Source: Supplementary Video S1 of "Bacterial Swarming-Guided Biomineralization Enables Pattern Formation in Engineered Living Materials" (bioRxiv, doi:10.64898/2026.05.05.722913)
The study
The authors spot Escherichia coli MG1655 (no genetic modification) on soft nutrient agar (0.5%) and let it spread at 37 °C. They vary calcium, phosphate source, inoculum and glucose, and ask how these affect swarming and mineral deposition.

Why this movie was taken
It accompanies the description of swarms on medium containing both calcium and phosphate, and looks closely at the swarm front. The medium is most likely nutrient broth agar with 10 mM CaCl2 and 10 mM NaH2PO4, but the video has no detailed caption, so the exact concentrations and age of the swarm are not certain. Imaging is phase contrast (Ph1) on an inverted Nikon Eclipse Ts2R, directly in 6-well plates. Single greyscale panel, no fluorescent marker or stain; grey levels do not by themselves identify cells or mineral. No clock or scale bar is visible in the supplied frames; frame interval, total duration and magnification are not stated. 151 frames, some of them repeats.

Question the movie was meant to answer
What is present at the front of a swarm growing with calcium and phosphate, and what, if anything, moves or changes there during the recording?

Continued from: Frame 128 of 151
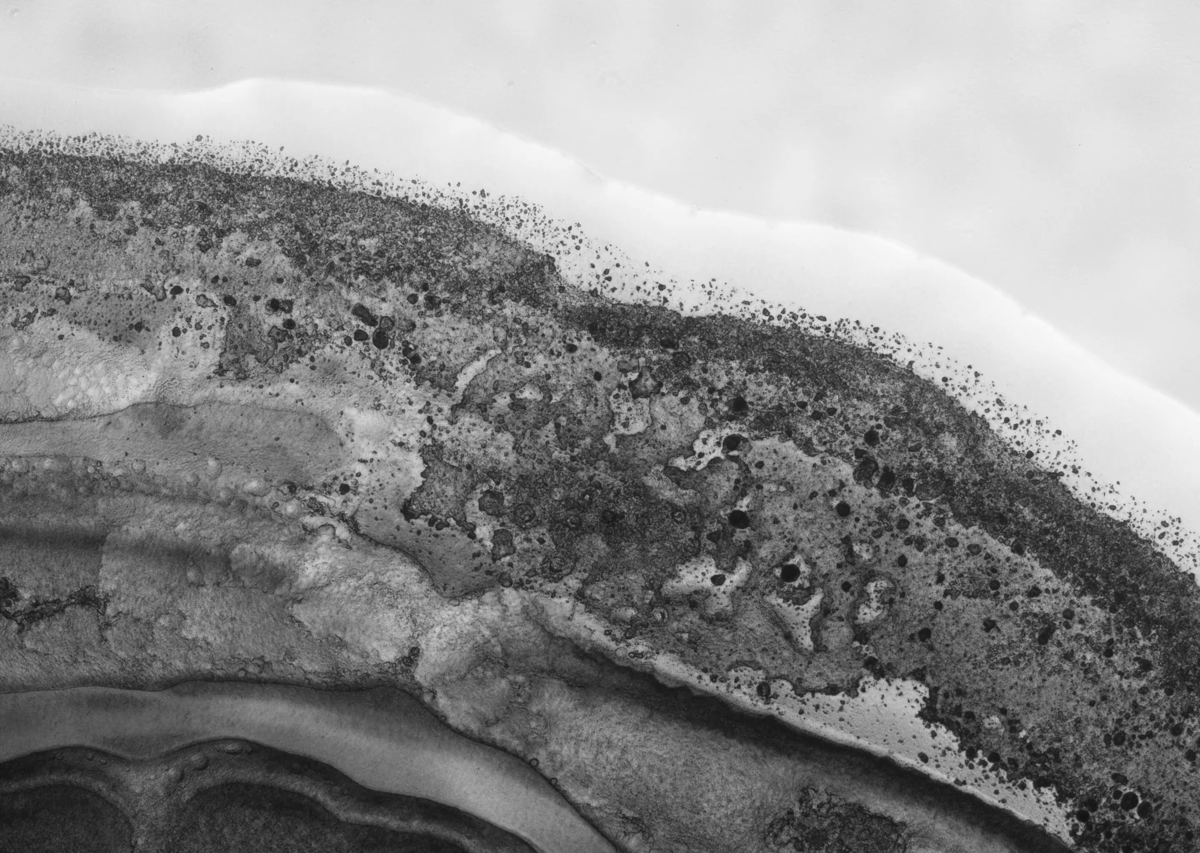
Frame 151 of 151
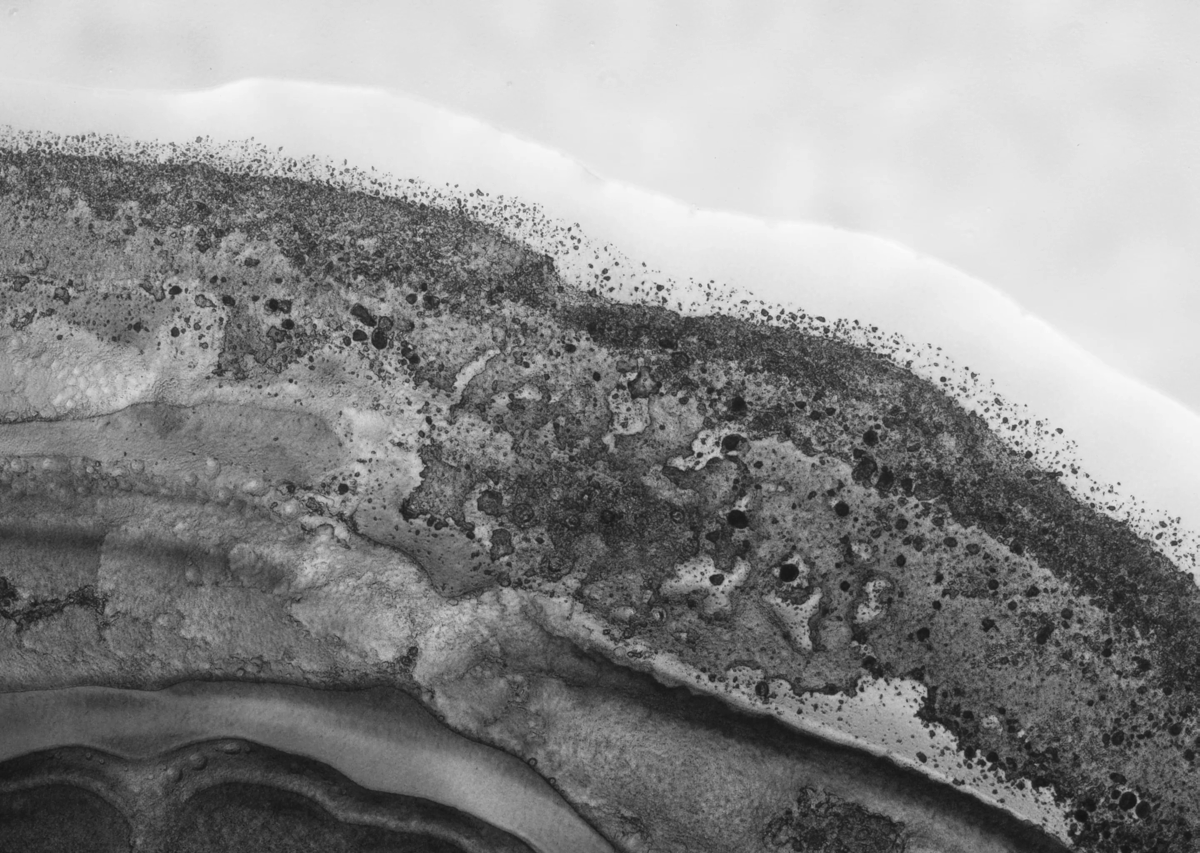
The swarm ends the recording without having spread, but its leading grains have been reshuffled. In these last 23 frames the elongated grain at the fringe tilts back by another 30 degrees or so, close to its starting angle but farther along the front, and the two rounded grains by the notch stand apart again. Since the start, grains at the outer fringe have typically moved about two fifths of a grain's width, and the most mobile tenth by more than four fifths, with almost no net outward travel. The whole field also slides sideways together near the end, which is sample drift and is left out of these distances.

The belt shifts by only a small fraction of a grain's width, and the large dark bodies and the borders of the pale gaps keep their layout. The mid-grey material between belt and gap has kept nearly the same fine texture throughout, so its faint flicker gives no good evidence of swimming.

The movie therefore shows a loose, stirred fringe of grains in front of a consolidated swarm. What moves the grains is not seen. How the zones formed is not seen either: my first suggestion that bodies farther back had grown or merged for longer remains untested, and the mineral identity of the grains needs chemical evidence.

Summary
An E. coli swarm spreads as flagellated cells in a thin liquid film drawn from soft agar. In other work, E. coli growing in rich medium ends by making it alkaline, to about pH 8.5 (PMC7693008), which favours calcium phosphate precipitation; neither pH nor mineral is measured here. At frame 1 the swarm is already zoned from the outside in: a probable film edge, a clear strip, scattered grains, a dense granular belt, a patchy zone with large dark bodies, and folded layers toward the interior.

From frame 1 to 151 the film edge does not advance, the belt and folds keep their layout, and no large body visibly grows or merges. The scattered leading grains do move. They shift relative to one another, an elongated one turns by about 50 degrees and then back, and two rounded ones come into contact and part again. Outer grains end typically two fifths of a grain's width from where they began, after drift of the whole field is removed, while the interior and the grains in the pale gaps stay still. The leading grains make almost no net progress outward. Real elapsed time is unknown, and how the zones formed was not seen.

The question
The movie answers this largely for movement and partly for identity. Present at the front are a film edge, a clear strip, then grains of graded density and size, with folded material behind. What moves is the fringe of grains ahead of the belt; what does not is the consolidated swarm behind it, apart from a coherent sway of the belt and the granular region behind part of it, by less than a fifth of a grain's width, which could be gentle deformation or an optical effect. The fine texture of the patchy zone stays nearly the same throughout, so it gives no good evidence of swimming cells. Individual bacteria are not resolved, so what pushes the leading grains is not seen. Phase contrast cannot say whether grains are mineral or cell clusters, so the movie alone does not show mineral at the front.

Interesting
1. The grain front roughly follows the lobed film edge across a clear strip. Liquid may spread ahead of the grains, or conditions for precipitation may lag behind the edge. The pattern is clear, the cause a guess. Fluorescent cells and a pH-sensitive dye would show whether cells occupy the strip and where pH rises.

2. Crowded small grains form the belt, while larger, rounder bodies lie behind it. This could reflect longer growth, dissolution of small grains feeding large ones, or cell clustering. I am confident of the zoning, not the mechanism. Hours-long time-lapse, Raman spectroscopy, mild acid and a calcium-free control would separate these.

3. Leading grains wander, while similarly small, isolated grains in the pale gaps do not. Near neighbours move together, and each grain keeps its direction for a while before the motion becomes random. That fits stirring by unseen swimming cells, small currents in the film, or neighbours tethered by sticky matrix. I am confident of the motion, not of its driver. Tracking grains at a known frame rate in wild type and in a non-motile mutant would test it, with some care, since E. coli lacking flagellar propulsion can still spread on soft agar through fluid flow when given fermentable sugar (PMC12632270). Motion that continues without motile cells would point to the film itself.

